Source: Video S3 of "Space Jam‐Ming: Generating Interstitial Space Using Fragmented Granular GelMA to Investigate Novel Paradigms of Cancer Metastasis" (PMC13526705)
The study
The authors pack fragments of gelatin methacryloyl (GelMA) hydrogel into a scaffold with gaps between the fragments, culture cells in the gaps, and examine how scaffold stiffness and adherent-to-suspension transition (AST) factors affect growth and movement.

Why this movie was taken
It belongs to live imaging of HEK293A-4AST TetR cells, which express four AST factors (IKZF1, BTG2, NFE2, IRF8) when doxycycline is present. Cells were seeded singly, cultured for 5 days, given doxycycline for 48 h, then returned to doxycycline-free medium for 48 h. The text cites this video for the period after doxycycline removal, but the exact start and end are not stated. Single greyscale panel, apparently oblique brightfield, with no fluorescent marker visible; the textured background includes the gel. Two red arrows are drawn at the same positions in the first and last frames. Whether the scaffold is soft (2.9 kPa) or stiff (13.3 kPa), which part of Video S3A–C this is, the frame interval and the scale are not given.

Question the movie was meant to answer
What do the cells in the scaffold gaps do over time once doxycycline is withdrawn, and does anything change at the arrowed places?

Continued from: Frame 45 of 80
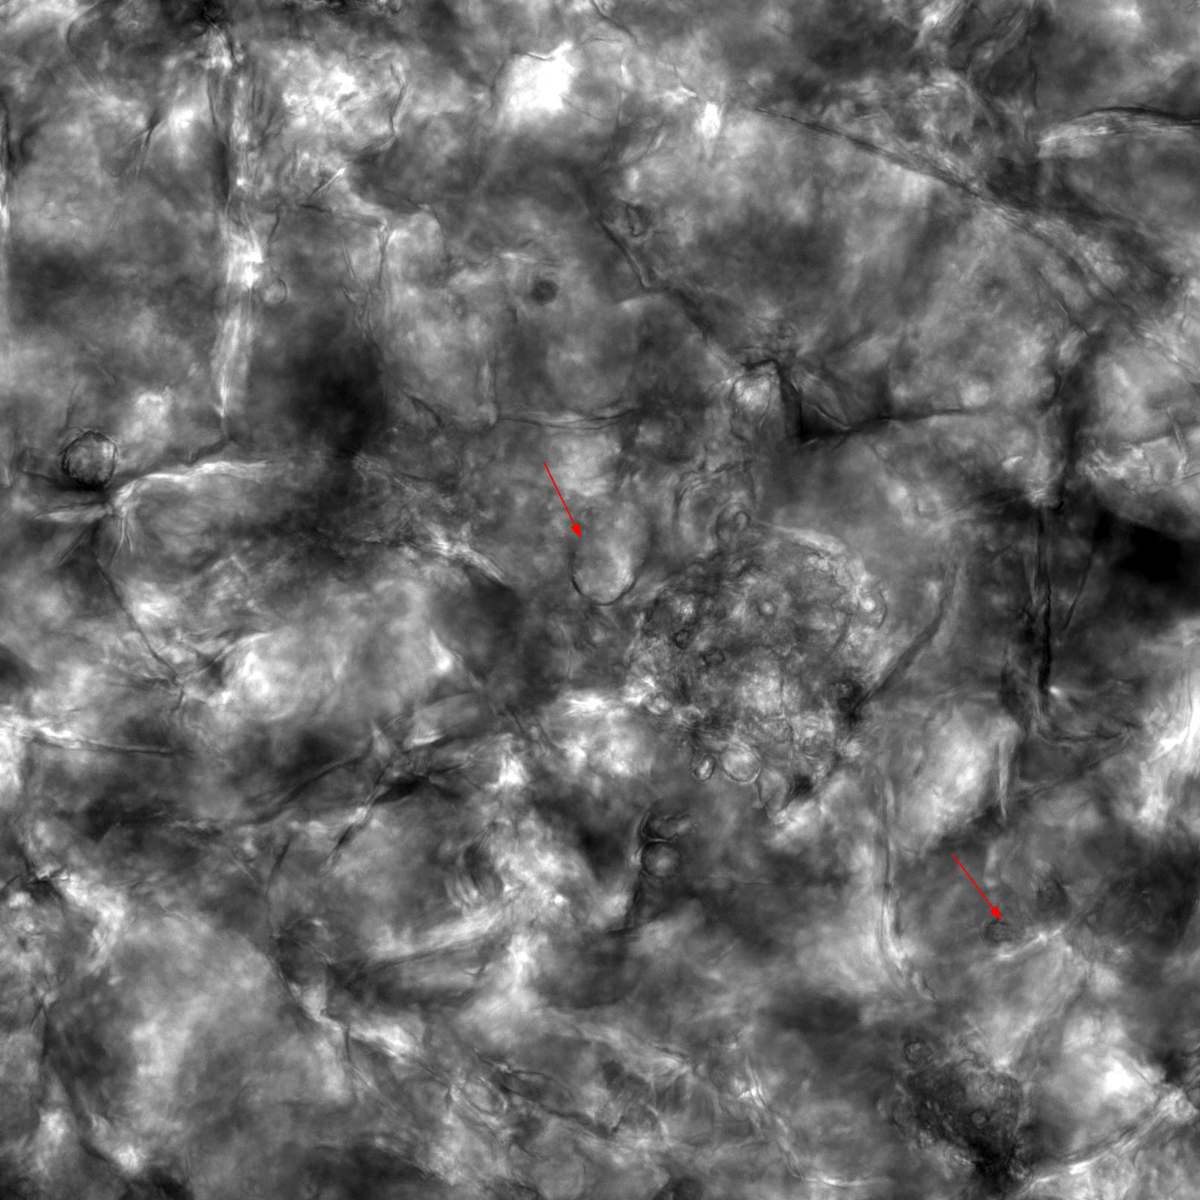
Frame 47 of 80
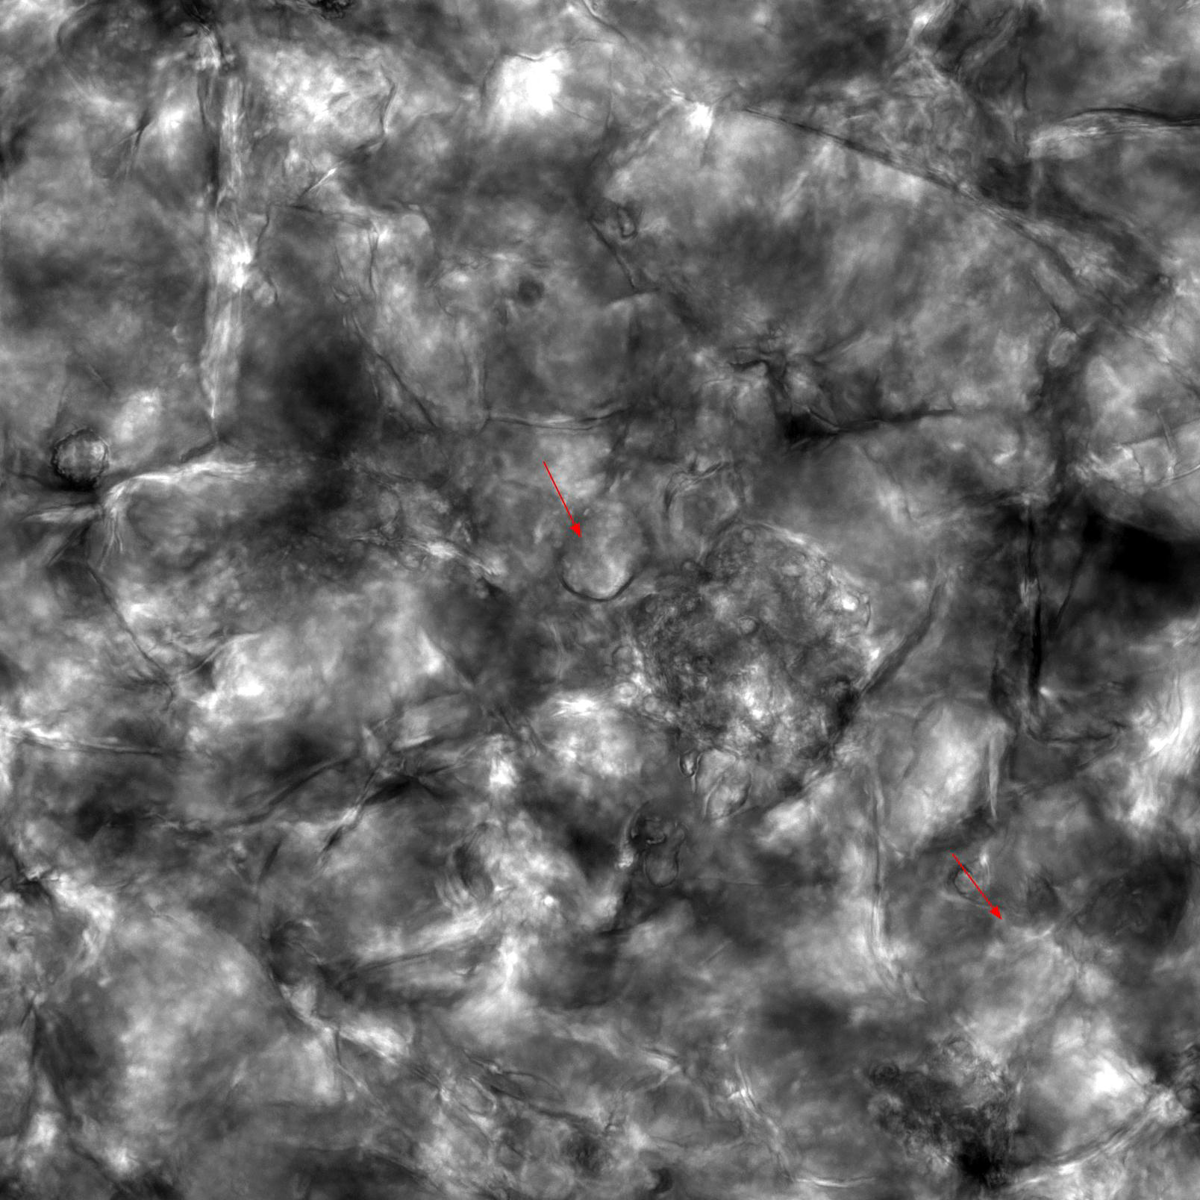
The loose cell above the colony reaches the seam junction. Its ring-like outline sits at the junction at frame 46, about one further cell diameter along the same path, then blurs at frame 47, probably by leaving focus. It stays round, so it is sliding between fragments rather than spreading on them.

Cells at the colony's lower margin and in the nearby gap change shape rather than place. A smooth round cell there holds its form for one step, then gives way to a longer, angular outline pointing into the gap. By the same step, the round body at the seam between the arrows has become elongated and irregular. Both changes exceed bed drift. Actomyosin-driven deformation or blebbing of weakly gripped cells is probable, and early re-attachment is possible, but neither cell lies flat along gel.

The granular body at the lower arrow tip is gone after one step, while a larger rounded outline emerges beside that arrow's shaft and sharpens. One cell may have moved by more than its own diameter, but no intermediate position links the two.

The lobe at the upper arrow tip widens, then rounds again. The loose body against the other seam stays round and trapped.

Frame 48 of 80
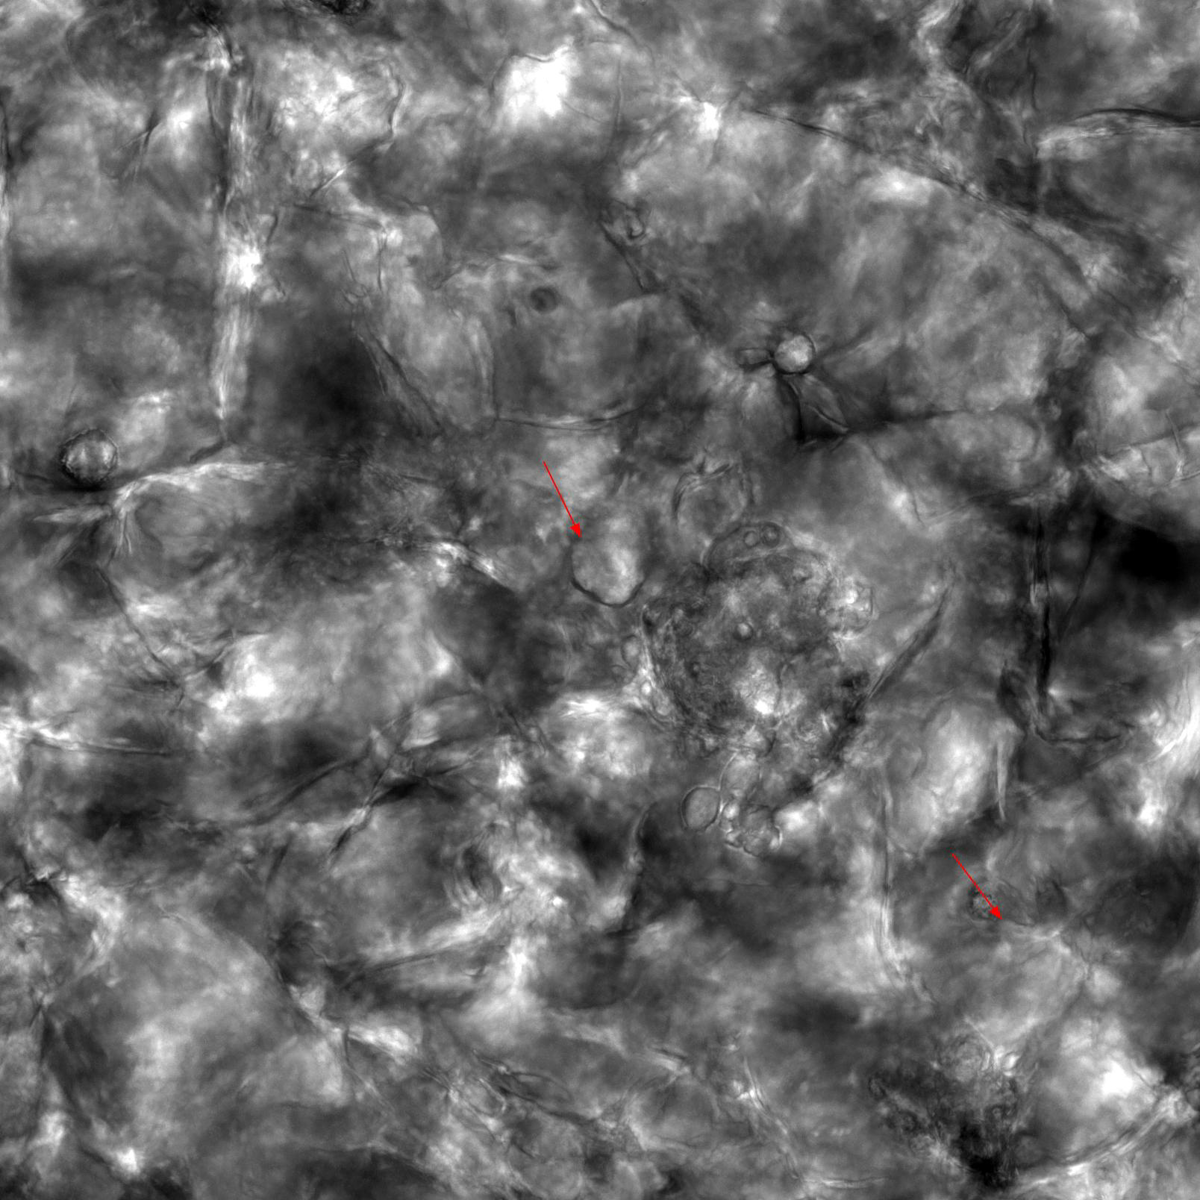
Loosely held cells are shifting position and shape quickly in the gaps, and none is settling onto the gel. The irregular body at the seam between the arrows is gone after one step, which weakens the idea that it was re-attaching. A smooth round cell of similar size now sits between that seam and the colony's lower margin, where several rounded bodies push farther into the gap and touch it. The seam body most likely rounded up and moved to the colony, although a margin cell could have bulged out. Weak integrin grip with active cortical contraction would suit either.

At the seam junction above the colony, a sharply rimmed, bright round body stands out. A ring-like body lay at nearly the same place two frames earlier, so this is probably the same loose cell back in focus rather than a new arrival. A smooth cap holding two small round bodies becomes distinct on the colony's upper edge, perhaps vacuoles or blebs.

By the lower arrow, the granular body lies nearer the tip than the outline beside the shaft did, by less than its own diameter, so it is probably one cell easing back. The lobe at the upper arrow narrows slightly, and the trapped body stays round.

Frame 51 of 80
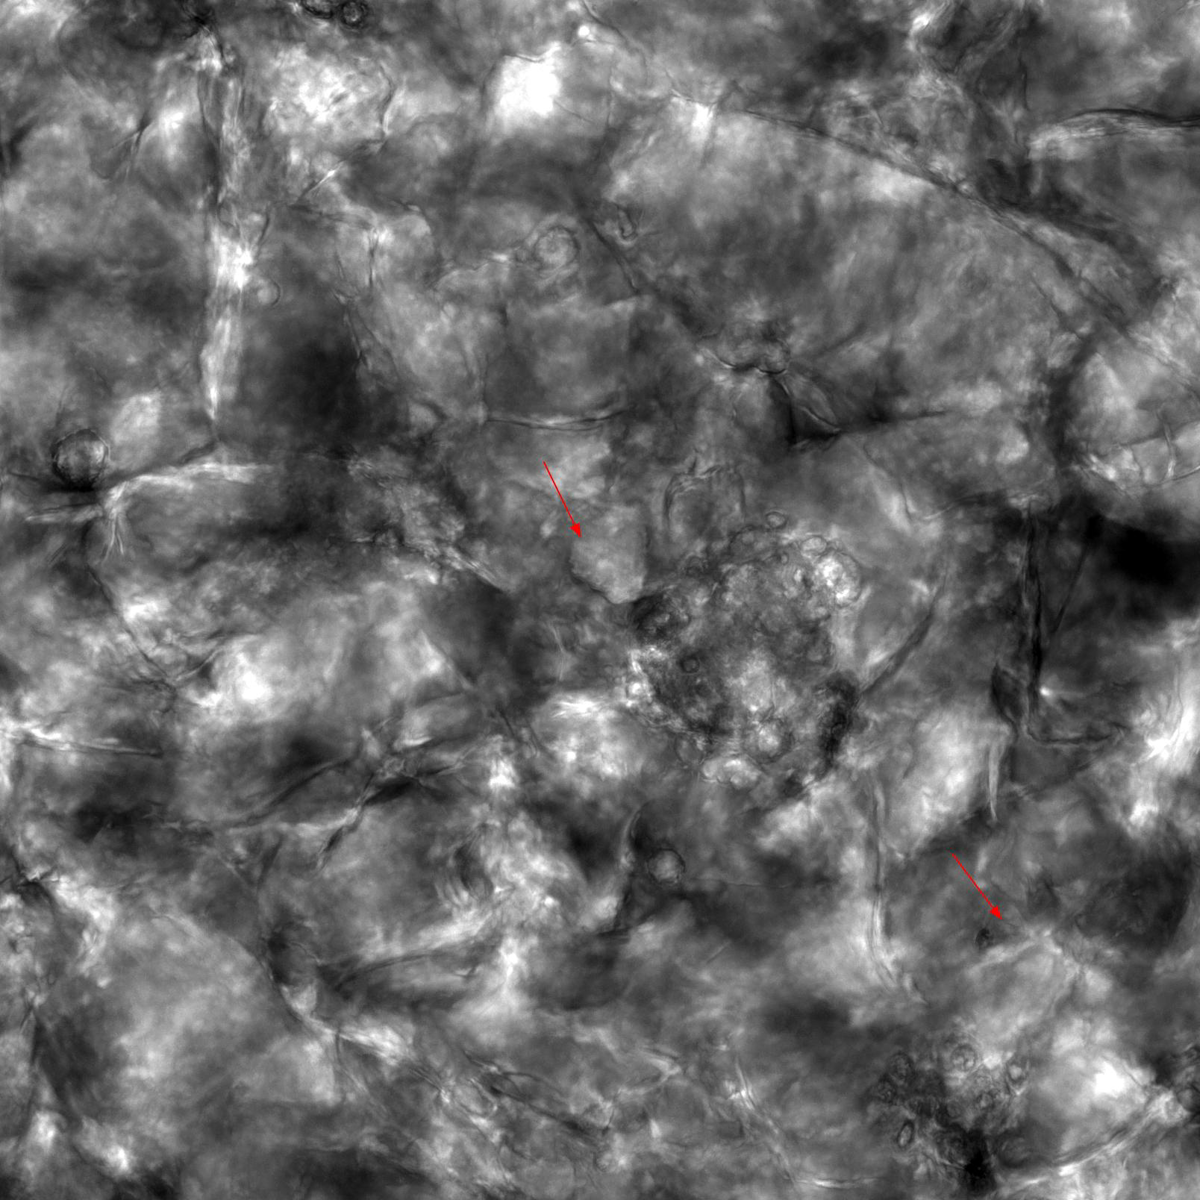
A whole cell begins to squeeze along the seam above the colony. Round at the junction at frame 49, it lengthens toward the seam at frame 50 and by frame 51 is a two-lobed body bent around the gel corner, its centre shifted by about one cell diameter while the corner stays still. A weakly gripped cell driven by cortical contraction would move through a narrow gap this way; amoeboid cancer cells in confinement pair low adhesion with high contractility and blebs (PMC13286362).

The colony's lower margin retracts. Its rounded lobes narrow to a single blunt finger and are gone by the end. The round cell that had been touching them points back toward the seam at frame 49, and at frame 50 a round body sits where the seam cell had been before its excursion. That cell returning is the simplest reading, so this is poor evidence for shedding.

At the lower arrow, a small granular body eases back past the tip, then stops, becoming smaller and darker; it lies about where the earlier body had rested. The lobe at the upper arrow tapers toward the colony, whose nearby edge has darkened and bulged. Round outlines sharpen in the second colony. No cell visibly spreads.

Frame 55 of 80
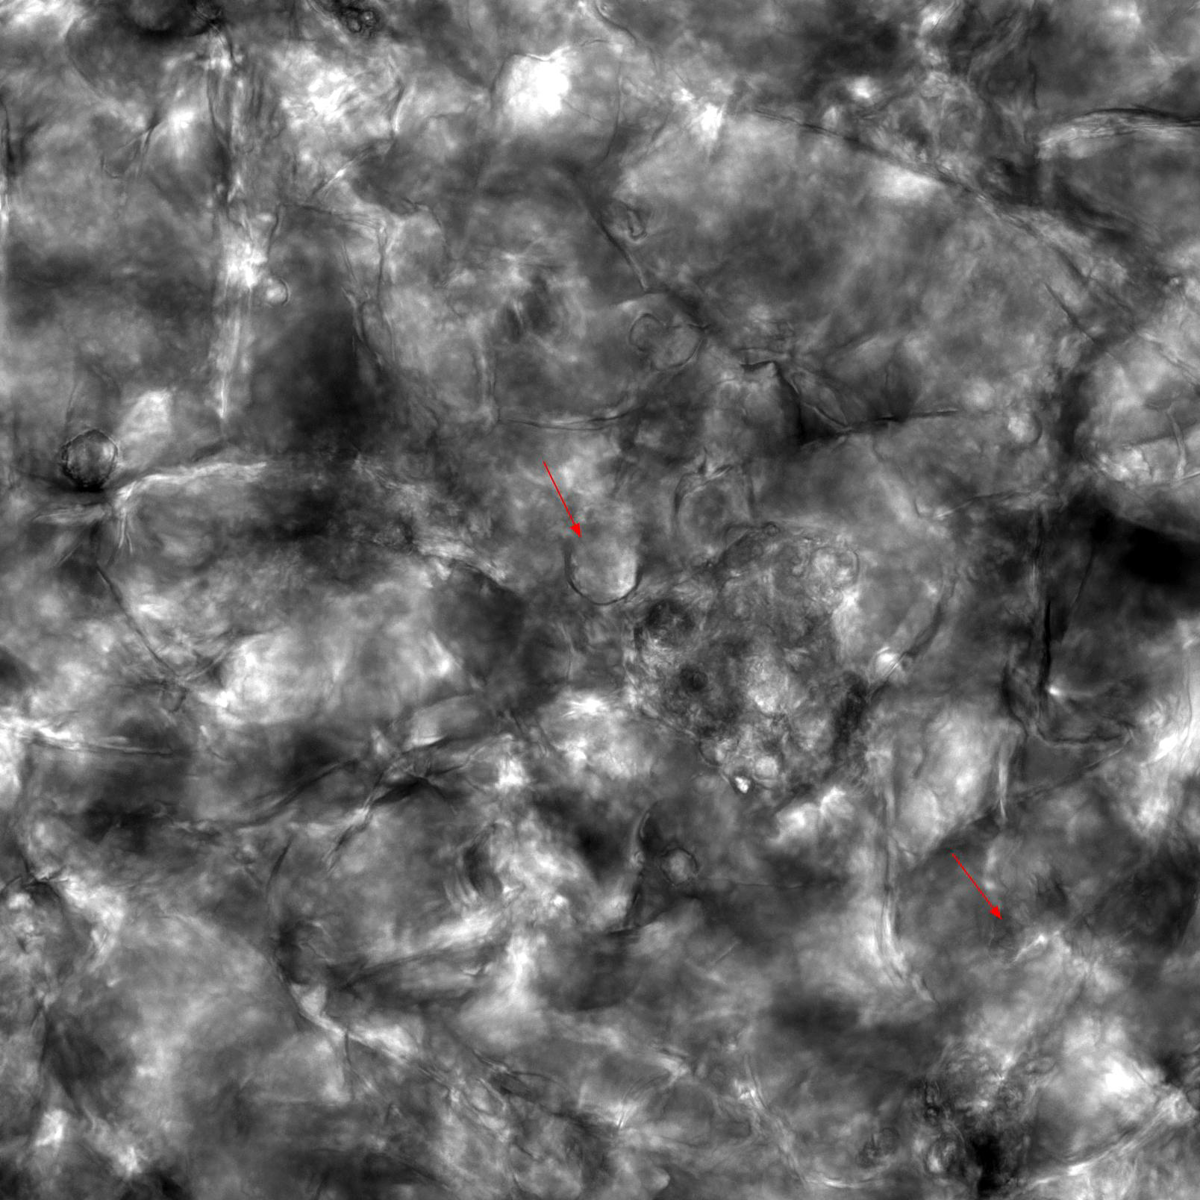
The cell squeezing along the seam above the colony completes its passage. Its body slides away from the junction, is a blunt, two-lobed oval along the seam by frame 53, and has then travelled about two and a half cell diameters from the junction in three steps while the gel corner stays fixed. At frame 55 a larger, thin-rimmed outline bulges beside the same stretch of seam, probably the same cell pushed sideways into the neighbouring gap. Its smooth, changing shape fits low-adhesion, contractile movement and shows no flat spreading.

The caged colony pushes out rounded cells or blebs at its lower margin and pulls them back. A pointed outline and a bright round body become a row of smooth lobes, then a compact edge carrying a small, sharply refractile body, which could also be a dying fragment.

The round body beside the seam below keeps its place and stays round, so it shows neither onward migration nor re-attachment. The lobe at the upper arrow changes from tapered to smoothly rounded but stays put. The granular body near the lower arrow fades without a visible exit, and outlines in the second colony also blur, so focal depth may explain both. Late on, a bright body appears on the colony's flank away from the upper arrow.

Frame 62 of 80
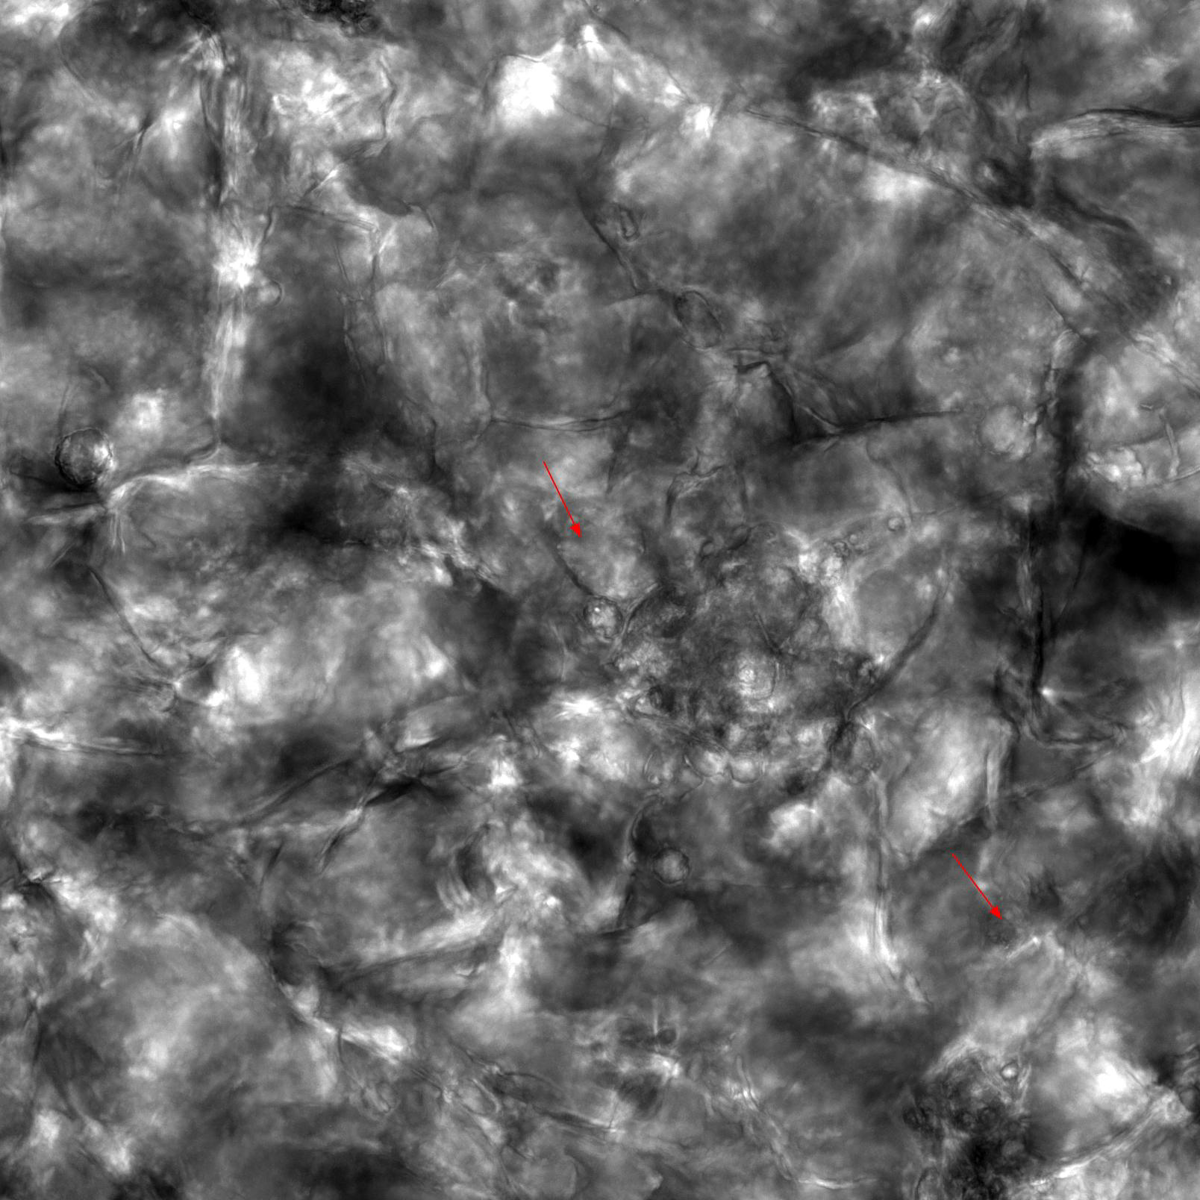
The colony beside the upper arrow stays caged, but a small round body travels away from its upper shoulder, on the flank away from the arrow. It advances about three of its own diameters into the gap and nearly stops, while the gel barely moves. Bead-like bodies trail behind it, and a thin, smooth outline late on seems to join it to the colony. It is much smaller than the trapped cell against the far seam, so a bleb at the tip of a thin protrusion is likelier than a migrating cell.

The cell that had passed along the seam above draws back from its large, sideways bulge to a compact round form by frame 57, then lies as an oval along the seam and holds its place. It has moved and lodged without spreading.

At the lower margin, the refractile body gives way to a row of smooth lobes, so rounding or blebbing continues there. The lobe at the upper arrow tapers again, and a round body becomes distinct where it meets the colony; this fits a contracting protrusion, though focus may contribute. Both settled round bodies stay put. Beside the upper seam and below the gap between the arrows, small groups of dark round bodies change arrangement within their own gaps. Round outlines sharpen again in the second colony.

